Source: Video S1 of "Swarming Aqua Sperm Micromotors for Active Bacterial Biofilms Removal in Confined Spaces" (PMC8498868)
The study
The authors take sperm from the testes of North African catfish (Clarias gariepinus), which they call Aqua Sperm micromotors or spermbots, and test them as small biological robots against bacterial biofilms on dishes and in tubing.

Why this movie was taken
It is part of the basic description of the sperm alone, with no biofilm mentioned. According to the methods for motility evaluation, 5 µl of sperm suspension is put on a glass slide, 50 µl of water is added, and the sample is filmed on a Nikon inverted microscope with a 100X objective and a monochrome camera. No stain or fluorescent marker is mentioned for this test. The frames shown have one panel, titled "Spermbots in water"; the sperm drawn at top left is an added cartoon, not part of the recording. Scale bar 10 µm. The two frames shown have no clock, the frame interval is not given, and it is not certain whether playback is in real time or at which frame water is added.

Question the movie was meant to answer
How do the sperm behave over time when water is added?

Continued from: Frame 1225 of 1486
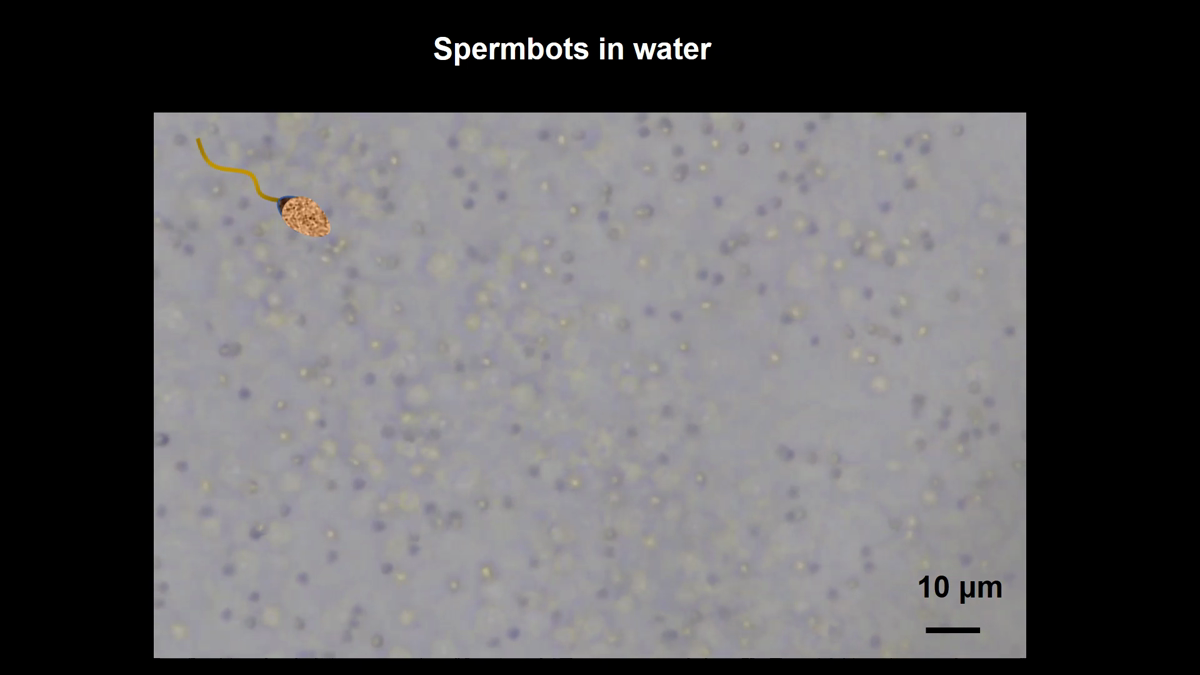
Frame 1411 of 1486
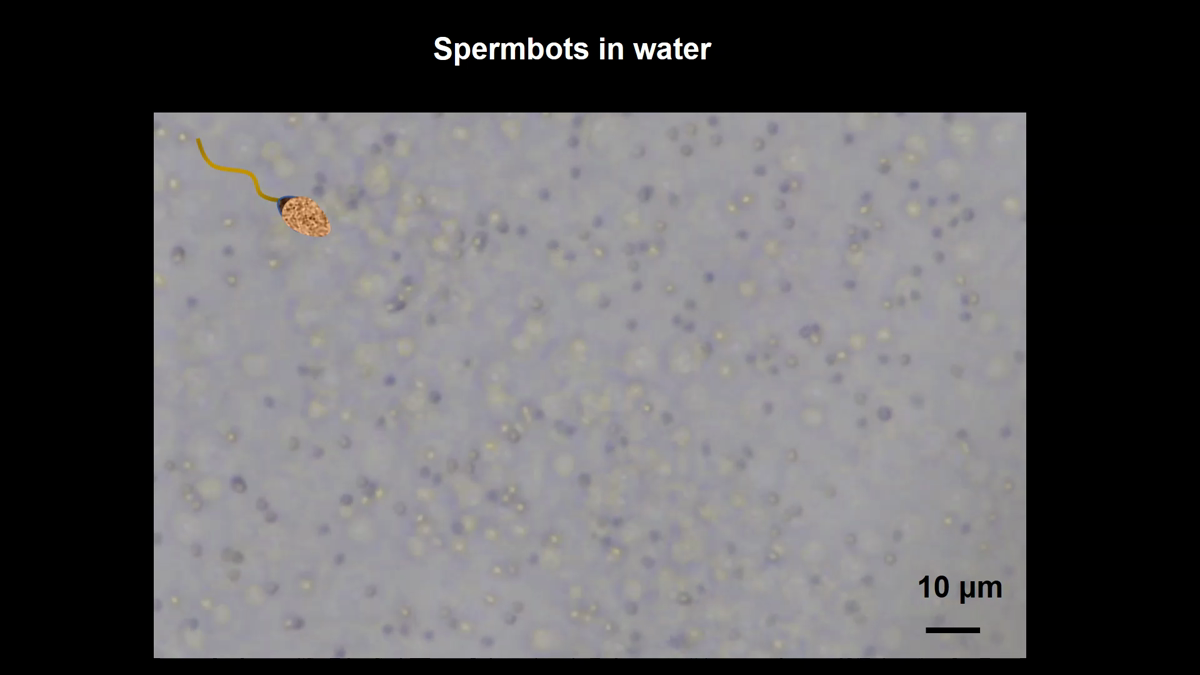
Most sperm are now nearly at rest, while a minority keeps swimming. By the end of this stretch close to 80% of heads have a head within 1.5 µm of their old place three frames later, up from about 69% at its start, and the pattern of heads stays recognizable over longer spans than before. Single dark heads still travel past these slow neighbours from view to view.

A small cluster of dark and bright bodies, left of centre, gives a slow reference. From about frame 1256 it drifts about 9 µm by 1318, then only about 3 µm more by 1411, turning as it goes. It is probably a few sperm stuck together or to debris, so adhesion likely occurs here at least once. Nearby heads move past it along their own paths, as flagellar propulsion would carry them, although flagella remain unresolved.

The sparse pocket on the right lingers but shifts. Heads stay intact, with no obvious swelling or progressive loss, so the sperm are losing motility without visible lysis, as expected if energy for dynein runs out before the cells burst.

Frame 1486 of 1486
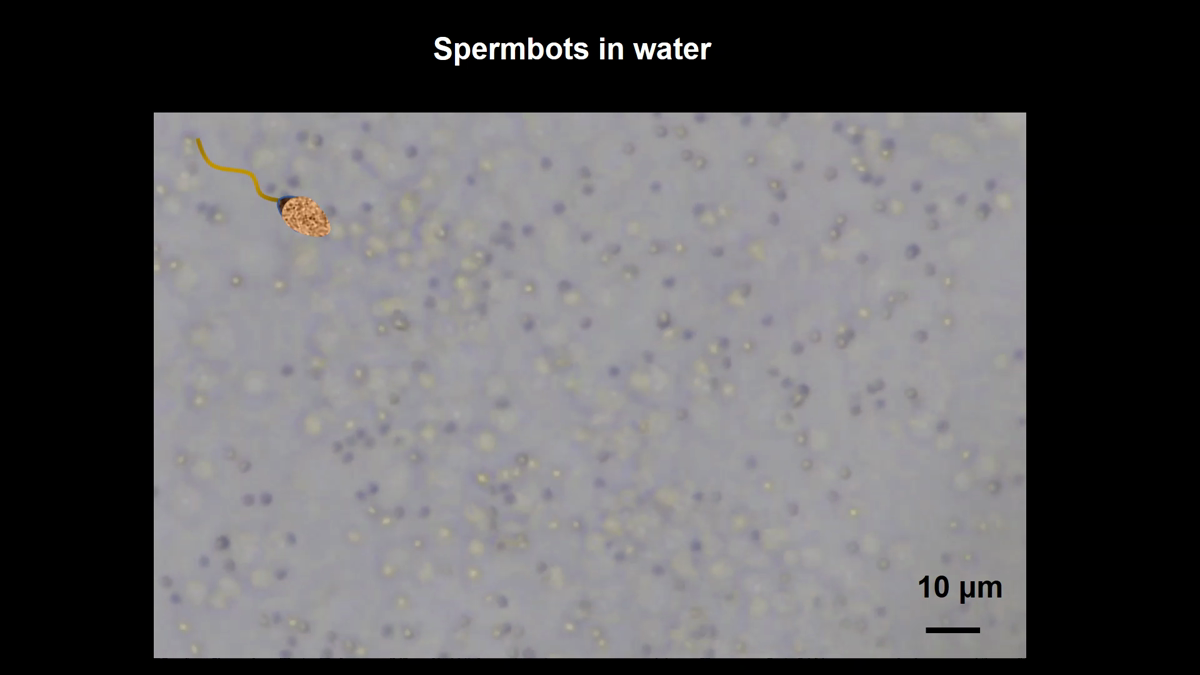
Most sperm have come nearly to rest, with a small swimming fraction left at the end. About 85% of heads now have a head within 1.5 µm of their old place three frames later, the steadiest since the rapid swimming began. Heads that can be followed move a median of only about 0.3 µm per three frames. About 18% still exceed 0.8 µm, on nearly straight paths spread over all directions while the fluid shows almost no shared drift, so these are swimming. A loose chain of heads left of centre changes shape as its members move at different rates, while the nearby cluster moves only about 3–4 µm.

If playback is near 25–30 frames per second, the median is about 3 µm/s and the faster trackable cells about 10 µm/s, far below freshly activated sperm of other freshwater fish, such as 63–90 µm/s in burbot [PMC5955499]. Having swum rapidly earlier, these cells have probably spent much of their ATP; osmotic injury to the flagellum is an alternative. Heads end intact, without obvious hypotonic swelling or widespread lysis.

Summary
Catfish sperm are built for external fertilization. In Clarias and many other freshwater fish, high osmolality keeps them quiescent; dilution in water starts dynein-driven flagellar beating [PMC5955499], which typically lasts only tens of seconds [PMC8430650] as ATP runs down and hypotonic stress builds.

This movie shows much of that sequence. At first (1–292) the sperm are quiet: wherever they are in focus, heads keep their neighbours and drift together, interrupted by shading, defocus, a near-empty view (79–112) and shared streaking at 217, 237–241 and 295 as the slide or fluid is moved. From 298 to about 331 the heads begin to move independently, until almost none can be followed over three frames, while larger passive cells drift slowly beside them. This rapid swimming lasts to about 600, alongside a bulk flow that peaks near 400 and dies away. The population then slows steadily to the end: heads still near their old place after three frames rise from about 12% (chance about 10%) near 586 to 40% near 826, 69% near 1186 and 85% near 1426. The head images do not enlarge, and there is no mass lysis or progressive clumping. Flagella are never resolved.

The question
Largely yes. After the last disturbance the sperm switch from a quiet, drifting layer to vigorous independent swimming, then slow gradually and unevenly, leaving a swimming minority of roughly a fifth of trackable heads at the end. Water probably mixed in around 292–298, but its entry is not visible; the dimming at 16–34 was not followed by swimming in the sperm that can be followed. Bulk flow contributes to the early movement, but does not account for it, because heads cannot be matched even after shared drift is removed. Later, heads move in all directions in almost still fluid. Absolute speeds and duration depend on the unknown frame interval. At 25–30 frames per second the active period would span about 40–50 seconds. Why they slow is not reported: ATP depletion is likely, osmotic injury possible.

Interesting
First, motility is lost unevenly. Near 1000, a third of trackable heads swim on smooth paths while neighbours hold still. Sperm may differ in ATP reserves or in when they met water. I am fairly sure of the mixture, not of its cause. Tracking single cells with a dye marking the water and an ATP reporter would test this.

Second, heads stay about 2–3 µm across through activation and slowing. The sperm seem to stop without bursting, so they may limit water entry or run out of energy first. I am fairly sure there is no gross swelling, but small changes or midpiece and flagellar damage would be missed. Phase contrast with a viability dye, and restoring osmolality or adding ATP to demembranated cells, would test this.

Third, flattened larger cells, about 8–9 µm, tumble among the sperm at 298–424. They are probably red blood cells, so the preparation may be mixed, and they serve as passive tracers that separate swimming from flow. Their presence is certain, their identity is not. Nuclear staining and blood- and germ-cell markers would identify them.

